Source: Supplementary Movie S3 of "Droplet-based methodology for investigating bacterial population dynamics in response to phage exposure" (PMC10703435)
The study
The authors trap picolitre water-in-oil droplets holding E. coli, alone or mixed with phage, in a microfluidic chip and follow the bacterial populations by time-lapse fluorescence microscopy. The phages are T7 (DNA genome), MS2 and Qβ (RNA genomes).

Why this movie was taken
It is one of two example droplets from the T7 experiments. E. coli K-12 MG1655 derivative (probably strain TB204; the caption does not name it) constitutively expresses Superfolder GFP from the chromosome. In the TB204 experiment, bacteria were mixed with T7 at about one phage per cell before droplets were made. Growth medium is LB, 30°C. Greyscale is GFP fluorescence at one focal plane about midway through the droplet, 40× objective; cells off this plane look blurred. Droplet GFP signal serves as a proxy for population size. Phage is not labelled. Traps are 60 µm wide; droplets are 15 µm high. One frame every 3 min; the printed clock, apparently time since phage addition, runs from 14 to 218 min. Scale bar 10 µm (stated for Movie S1, presumably the same here).

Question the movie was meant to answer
How does the E. coli population in a single droplet change over time during exposure to phage T7?

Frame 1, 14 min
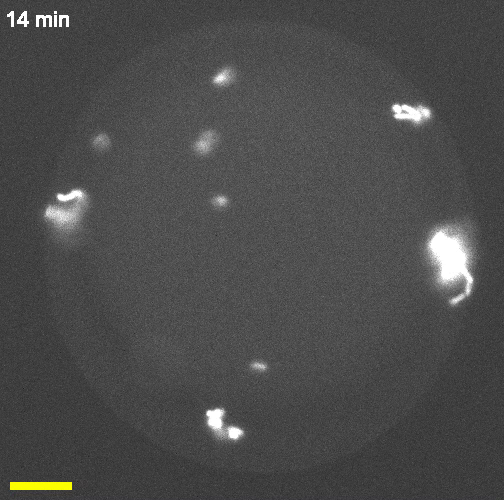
This droplet is a closed picolitre culture in which *E. coli* grows on LB while exposed to T7, a strictly lytic phage. The bacteria make Superfolder GFP constitutively, so signal held inside a cell marks an envelope that is still intact. The phage itself is unseen. From other work, T7 binds lipopolysaccharide, injects its DNA, redirects transcription with its own RNA polymerase, breaks down the host chromosome for nucleotides, and bursts the cell within tens of minutes, somewhat slower at 30°C than at 37°C. At about one phage per cell, random adsorption should leave roughly a third of cells initially uninfected, if every phage adsorbs. The experiment asks whether their growth can outpace successive rounds of infection in a space that neither phage nor cells can leave.

At 14 min the population looks intact: the cells retain compact, bright GFP, and no lysis is evident. Infected cells are probably still in the latent period, but GFP cannot distinguish them from uninfected ones. Most of the bacteria sit in dense clusters near the droplet edge, including short chains of rods, while a few cells lie alone, some blurred because they are off the focal plane. Clustering could matter, since a bursting cell would release phage right beside new hosts.

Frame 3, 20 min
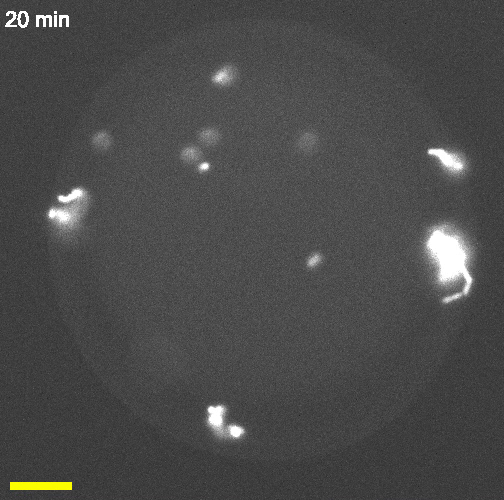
T7 has not visibly burst any cell by 20 min. The clusters keep compact, bright GFP, so their envelopes are holding, and infected cells are probably still assembling virions. From other work, T7 lysis takes roughly 25 to 30 min at 30°C in rich medium, so this calm does not show that the cells have escaped infection.

Some cells may still be growing. The end rod of the chain on the largest cluster looks longer at each time point, though by more than growth alone would usually give in 6 min, so it has probably also tilted into the focal plane. Two out-of-focus cells that overlapped are now apart, through either division or drift.

The lone cells change position and focus within minutes, at distances that Brownian motion could explain without swimming. Their appearance or loss is therefore not birth or lysis. One edge cluster shifts and turns as a unit, which suggests its cells stick together.

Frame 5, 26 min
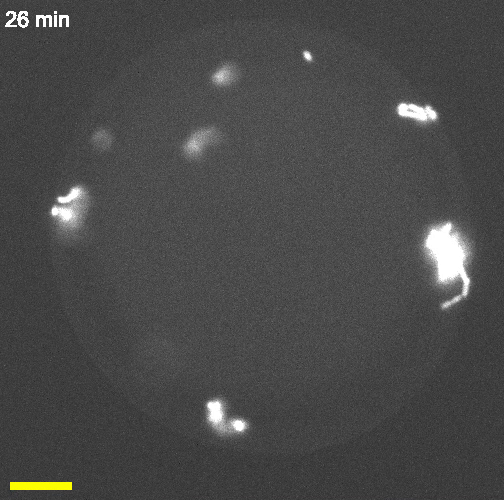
T7 still has not visibly burst any *E. coli* at 26 min. The settled groups along the edge keep their GFP, and the signal held by the whole population rises by about 5% in these 6 min, so some cells are still making protein. Infected members could be late in the latent period.

The clearest change is motion. The small cluster above the largest one leaves its place, appears far round the droplet edge by 23 min, and comes most of the way back by 26 min, now lying flat as a bundle of aligned rods; its total GFP barely changes, which supports this being one group. Thirty to forty µm in 3 min is too far for a clump this size to diffuse, and its neighbours stayed put, which argues against bulk flow. Some members are therefore probably swimming and towing the rest.

Only one of three loose cells seen at 23 min is still separate. The blurred pair gains about one cell's worth of GFP and so does the largest cluster, which has a new bump, so the other two most likely joined them rather than lysed. The chain's end rod lengthens from about 3.6 to 4.1 µm and begins to show a faint gap, so growth contributes along with any tilt.

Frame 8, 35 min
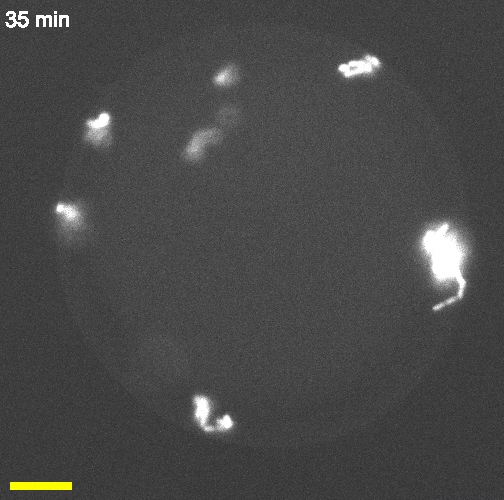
T7 still has not visibly burst the population at 35 min, slightly past the usual lysis time. The clusters stay bright and the population's held GFP is still rising, by about 9% since 26 min. Infection was therefore probably late, slow or patchy, with adsorption spread over time.

The end rod of the chain on the largest cluster lengthens from about 4 to nearly 6 µm and keeps a dim gap in its middle. This looks like growth into division, which would suit an uninfected cell, although it is fast enough that tilt probably contributes.

Some bacteria remain mobile. The bundle travels along the droplet edge, then turns back, supporting propulsion by its members. Late in the interval, the opposite edge cluster loses a bright bent group while a similar group appears about 12 µm away beside or over a lone blurred cell. The two parts together hold as much GFP as the cluster did before, so the group detached and moved rather than lysing. The formerly sharp lone cell keeps its total GFP as it blurs, so it drifted or swam inward and out of focus.

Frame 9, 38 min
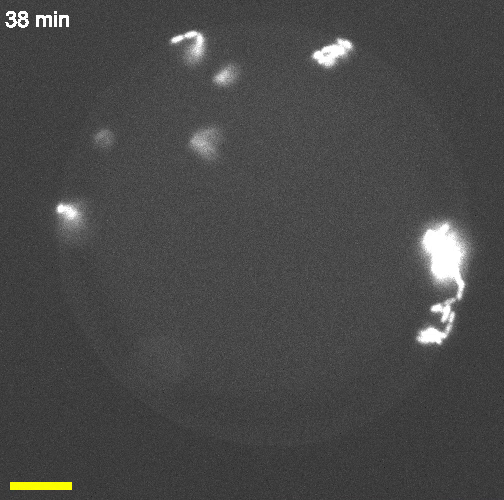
The bacteria are regrouping while still intact. T7 has not visibly burst a cluster by 38 min, although a cluster vanishes from the droplet edge. A group of similar bulk, a compact clump trailing short rods, appears on the chain of the largest cluster, nearly 40 µm away. The GFP that arrives there closely matches what left the old site, and the population's total does not fall, so the cluster most likely travelled and docked. So much new material in 3 min rules out growth, and lysis plus an unrelated arrival would need a coincidence.

The bent group also moves on, probably becoming the hooked chain about 20 µm farther along the edge. It leaves behind the lone blurred cell, which supports detachment over lysis. Such distances suggest that some members are still swimming and have energised membranes.

Docking probably packs more hosts together, so any later burst there could infect many neighbours.

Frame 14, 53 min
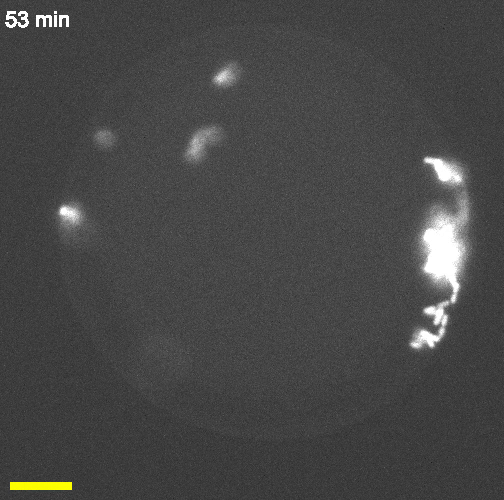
The bacteria are still regrouping, and T7 has not clearly burst any group by 53 min. The hooked chain crosses nearly 40 µm, passing out of focus, and by 44 min probably forms the blurred arm on the largest cluster, which gains roughly the chain's GFP. The bundle shuttles along the edge, then by 53 min apparently lands beside that arm, about 27 µm away. Growth cannot add such groups in 3 min, so local brightening there means gathering, probably by swimming cells whose membranes remain energised.

Growth is stalling. The population's held GFP rose by about a quarter from 14 to 47 min, then stops rising and slips slightly by 53 min. A phage-free droplet from the same study nearly doubles its signal over the same clock times. Clipping in the dense clusters hides some growth, but spreading infection could also be shutting down host gene expression: T7 proteins inhibit host RNA polymerase (PMC5569994). Near-synchronous infection of most cells should have lysed them by now, so many probably escaped the first round.

The opposite edge group loses about one cell's worth of GFP in a single step between 47 and 50 min, through a burst or a departure. The clump at the chain's far end loosens without losing much total GFP, so it is mainly rearranging. The blurred trio, formerly the pair, bends into a curve at constant GFP, so its cells are turning rather than growing.

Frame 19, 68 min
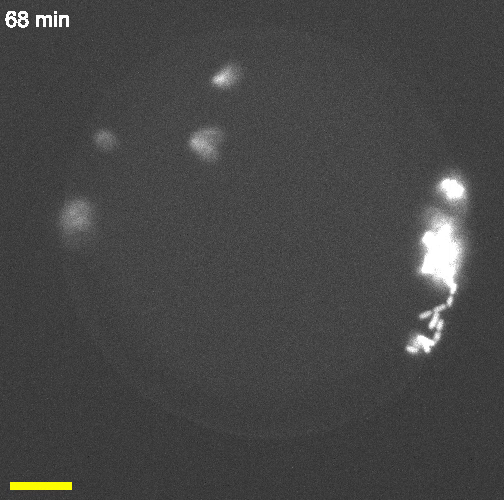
T7 has probably burst its first cells between 62 and 65 min. The group by itself on the opposite edge loses its sharp, bright pole in place, and with it about a fifth of its GFP, roughly one cell's worth; what remains stays steady. At the same time the group beside the largest cluster folds abruptly into a compact clump and its blurred arm fades, with a drop of about two cells' worth. Packing could hide some of that signal by clipping, but tilting alone would not remove it from the edge group. Isolated groups elsewhere keep their GFP and shape, so a focus change does not explain it. Overall the held signal is down by nearly a tenth from its peak.

The long transits have stopped, with no group crossing the droplet in these 15 min. Swimmers may be held by contact with other cells or the droplet edge, or infection may be draining their membrane energy.

In the chain, rods now lie apart with clearer gaps, suggesting completed divisions or loosening. Yet the chain barely lengthens or gains GFP, and the isolated groups stop brightening, less than healthy growth in LB would predict. Infection may be halting protein synthesis in some cells. The clump at the far end persists.

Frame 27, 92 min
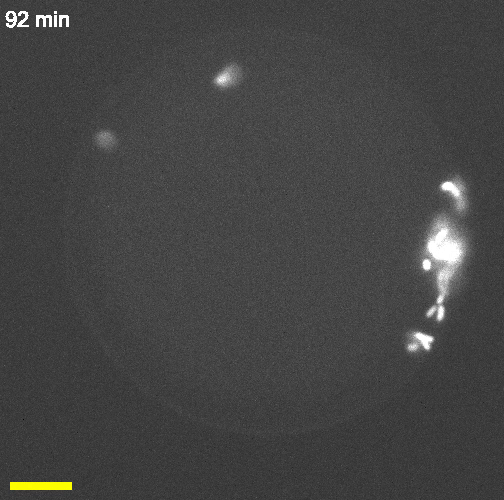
T7 is now very probably destroying the population, in patches. The small group above the largest cluster loses bulk steadily, about half of its GFP between 68 and 89 min. One of the three cells in the inward out-of-focus group disappears between 80 and 83 min, taking about a third of that group's signal while its neighbours stay. By 89 min the rods linking the chain to its far clump are gone and the largest cluster is much thinner. Between 89 and 92 min the rest of the inward group and the whole group at the far edge vanish together. Nothing comparable appears elsewhere, and remaining isolated cells stay equally bright, which argues against swimming, bleaching or focus.

From other work, T7 holin opens the inner membrane, enzymes digest the cell wall and spanins fuse the inner and outer membranes, ending in an explosive burst (PMC9569847), which would release GFP and progeny together. The medium glow stops falling and begins to rise by 92 min, as released GFP would make it do. Compact round bodies beside the clusters may be wall-weakened cells about to burst, or upright rods.

Phage should diffuse across this droplet within minutes, so scattered losses may share one wave of infection. The losses at 62–65 min came about one latent period before the 89–92 min disappearances, so they could have seeded them. Surviving groups could still be infected.

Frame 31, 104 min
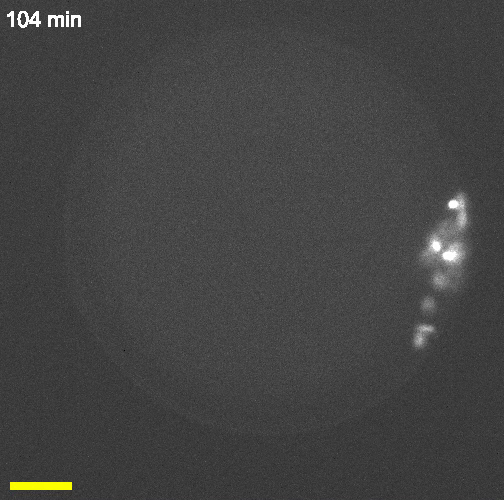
T7 lysis is now sweeping through most of the droplet, cell by cell. The pair of cells by itself on the opposite edge goes in two equal steps: its sharp cell disappears between 98 and 101 min, taking half the GFP, and the remaining blurred cell by 104 min. Another lone cell had already vanished by 98 min. Each kept its signal in place until it was lost, which fits abrupt membrane failure and GFP escape better than swimming. The loss of isolated cells also shows that infection is not confined to the clusters, as expected if free phage diffuse throughout.

Along the remaining edge, linking rods vanish, the far clump thins by 98 min, and the largest cluster keeps shrinking through 101 min; losses then slow. The population has lost more than half of its remaining GFP in these 12 min. Meanwhile the medium's faint glow rises by about a tenth, spread through the droplet, which fits GFP spilling from burst cells. The staggered bursts probably reflect different adsorption times.

The survivors may still be infected. The rods of the chain that turn into dim discs at 101 min keep nearly all their summed GFP, so they are out of focus rather than leaking. One round body beside the largest cluster looked rod-like at 98 min before disappearing, so it was more likely a tilted rod than a wall-weakened cell.

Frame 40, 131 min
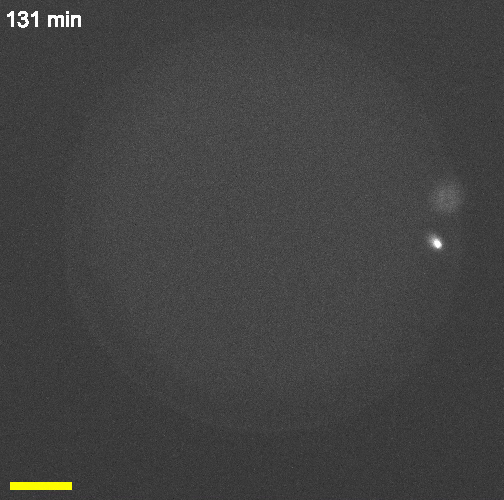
T7 lysis has nearly emptied the droplet, leaving two GFP-retaining bodies. By 110 min the *E. coli* linking the upper group to the main cluster are gone, exposing single cells. Between 110 and 113 min the sharp cell's bright neighbours shrink to a faint remnant and the far end of the chain vanishes, together about five cells' worth of GFP. The last dim cells disappear by 119 min, then losses stop as hosts run out. The medium's glow peaks at about 113–116 min, roughly a quarter above its level before the main wave, and then fades slowly, which supports GFP released by lysis.

The upper rod probably becomes the faint disc, which tightens and shifts by about 2 µm at 122 min and then returns, while the sharp cell beside it hardly changes. This means a cell moving or tilting, not one leaking GFP.

The other survivor stays bright and in place for 27 min, about one latent period, without visible growth or division, although its tilt hides length. If dozens of bursts each freed about a hundred phage, a susceptible cell should be hit within a minute. It may therefore be a slow or stalled infection, a dormant cell, or one with altered lipopolysaccharide. A healthy resistant mutant should have grown, and pre-existing mutants are rare in so few cells.

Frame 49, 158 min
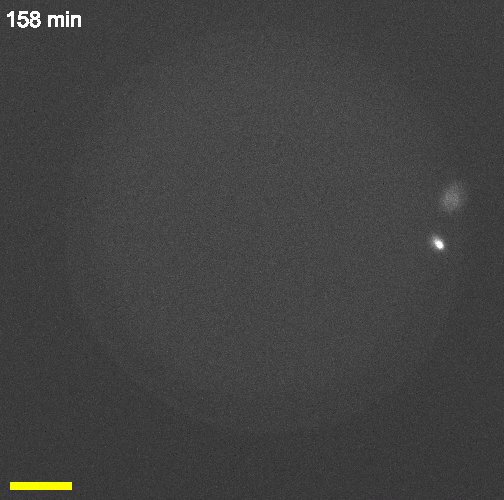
T7 lysis has stopped and regrowth has not begun: the same two GFP-retaining bodies persist through 158 min, with no new cell appearing beside them. The sharp survivor has now kept its signal and place for about 54 min since 104 min, roughly two latent periods, which makes an ordinary slow infection less likely. In LB at 30°C a healthy resistant cell should have divided at least once by now, yet this one shows no clear lengthening or splitting. Tilt could hide length, but its total GFP is also flat or slightly falling, so it shows no sign of growing.

A stalled infection, dormancy, or a cell that is already dead but unburst fits better. Superfolder GFP is very stable, so its retention shows a closed envelope, not metabolism.

The faint body holds steady until about 149 min, then becomes tighter and brighter, shifting a micron or so toward the droplet edge by 158 min. The sharp cell hardly changes meanwhile, so the faint one is probably moving or tilting closer to the focal plane, since leakage would dim it and growth could not shrink it.

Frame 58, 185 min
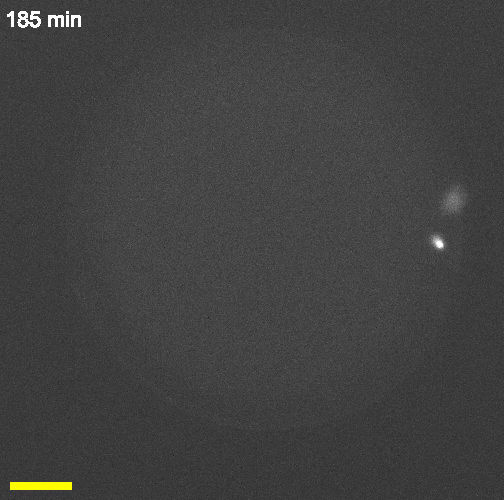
The droplet remains cleared, and both survivors still have intact envelopes. The faint body spreads again by 164–167 min and tightens by 173–176 min while its neighbour keeps its sharpness, so it is probably still rocking or tilting where it is held. At 179 min a different change occurs: the faint body resolves into a single bright rod about 3 µm long while its neighbour blurs into a wide, faint ring; by 185 min they have swapped back. Two cells trading sharpness together means the focal plane shifted, so they lie at different depths.

The brief view at the other depth also reveals no hidden colony. The upper cell has normal rod shape and strong GFP, with no visible swelling or division.

The lower cell has now lasted about 81 min since 104 min, roughly three latent periods, while healthy growth in LB should have brought about two divisions; its total GFP has not increased. Both are therefore more likely dormant, stalled in infection, or dead but unburst than growing resistant mutants; GFP alone cannot separate these.

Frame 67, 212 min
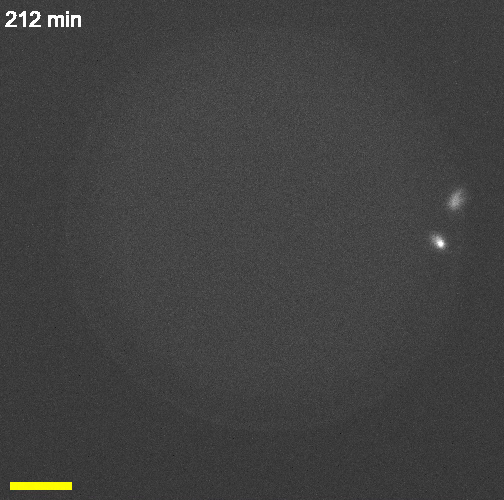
The droplet stays cleared through 212 min: T7 bursts neither remaining *E. coli*, and no regrowth appears. The two cells only trade sharpness slightly, the upper tightening as the lower spreads, then partly reversing, which again fits focus drift.

The lower cell has now outlasted the main lysis wave by about 108 min, roughly four latent periods, and healthy growth in LB at 30°C should have given two or more divisions. A growing resistant mutant is therefore still less likely, leaving dormancy, stalled infection or death without bursting.

Both cells also hold their place and orientation, whereas a free rod would tumble within seconds and diffuse about 10 µm between frames. They are probably stuck to the droplet interface or a trap surface, perhaps by debris from burst neighbours. Attachment explains why they stay put but does not show whether they are alive, and it would not by itself shield them from diffusing phage.

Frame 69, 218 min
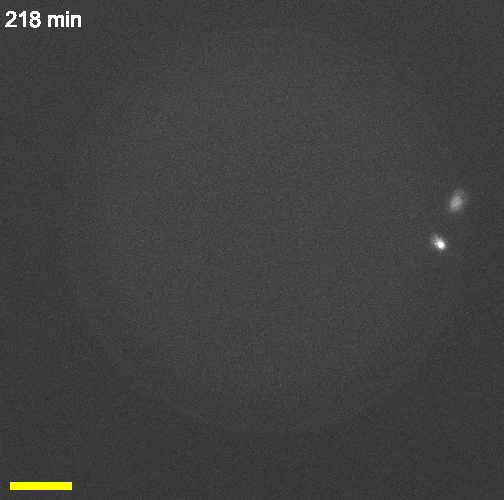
The droplet ends the movie cleared: T7 bursts neither remaining *E. coli*, and no regrowth appears by 218 min. The two attached cells keep their GFP, and their small opposite changes in sharpness reverse within 3 min, so these are focus drift rather than leakage or growth. The sharper cell has slowly lost about an eighth of its total GFP since 131 min, as bleaching without new synthesis could do.

Overall, the population's held GFP rose by about a quarter until 47 min, first clearly fell at 62–65 min, had halved by about 95 min, and reached two cells by 119 min before staying flat. Bacterial growth evidently did not outpace the phage here, and no growing resistant lineage emerged, as expected when so few cells are available to carry a rare mutation. The last two cells could be dormant, stalled in infection or dead but unburst. Regrowth on adding fresh medium, or a membrane-potential dye, could help separate these. Droplet GFP therefore reports unburst cells and may overstate living ones. The faint glow inside the droplet is mostly present from the start, so it is probably LB autofluorescence, but its rise during the lysis wave points to some released GFP as well.

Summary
The droplet is a closed culture in which *E. coli* and T7 meet and neither can leave. From other work, T7 commandeers transcription, makes progeny, then breaks the envelope and releases them to new hosts. Constitutive GFP reports cells that have not burst, whether alive or not. From 14 to 47 min the population's held GFP rose by about a quarter, much less than the near doubling in a phage-free droplet of the same study. Clumps crossed the droplet with their GFP conserved, probably towed by swimming members, and gathered on the largest edge cluster until 53 min. Brightening then stopped, and the first probable bursts came at 62–65 min. Losses spread in patches, fastest from 89 to 113 min, and took isolated cells as well as clusters. Half the GFP was gone by about 95 min and the last dim cells by 119 min, while the medium's glow rose slightly, as released GFP would make it do. This sequence fits staggered T7 lysis seeded by free phage, although phage were not seen. Two cells then kept most of their GFP to 218 min without visible division; one shifted or tilted where it was held, and focus briefly changed. No regrowth appeared.

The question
The population grew slightly, stalled, collapsed and did not recover: its signal peaked at about 47 min, fell from 62–65 min, and stayed flat after 119 min. The movie answers this clearly for unburst, GFP-retaining cells. The frames at 14 and 35 min show the intact population, 92 min the patchy loss, and 158 and 218 min the same two survivors. It answers only partly for living cell number and cause. Clumps hide counts and clip the signal, so early growth may be underestimated, and GFP cannot report viability. T7 lysis is the best explanation: the phage-free droplet keeps growing, and the other T7 droplet also stalls and collapses at similar times, losing every cell. But phage are unlabelled, and two droplets cannot show how typical the timing or the survivors are.

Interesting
1. The main collapse came long after the usual T7 latent period of about 30 min in LB (PMC9569847), and isolated groups stopped brightening tens of minutes before they burst. Slow adsorption, slow host physiology or a small first round of infection could explain the delay; shutdown of host gene expression could explain the plateau. I am confident of the timing, not its cause. Labelled phage, varied phage dose and a T7-promoter reporter would separate these. The droplet outline also narrows by nearly a tenth, mostly early; if this is water loss, rising osmolarity could slow growth, which a volume tracer could test.

2. Clumps travelled and merged, then stopped shortly before the losses, whereas cells in the phage-free droplet keep moving for hours. Swimming is likely; whether infection drained membrane energy or contact trapped the cells is a guess. A non-flagellated strain and a membrane-potential dye, with and without T7, would test this.

3. Two cells outlasted the lysis wave by about 100 min. Their intact envelopes are fairly certain, and the sharper one's GFP slowly falls, which argues against growth. Dormancy, stalled infection or death without lysis are all possible. Recovery in fresh medium, a T7-promoter reporter and re-exposure of any progeny to T7 would distinguish them.

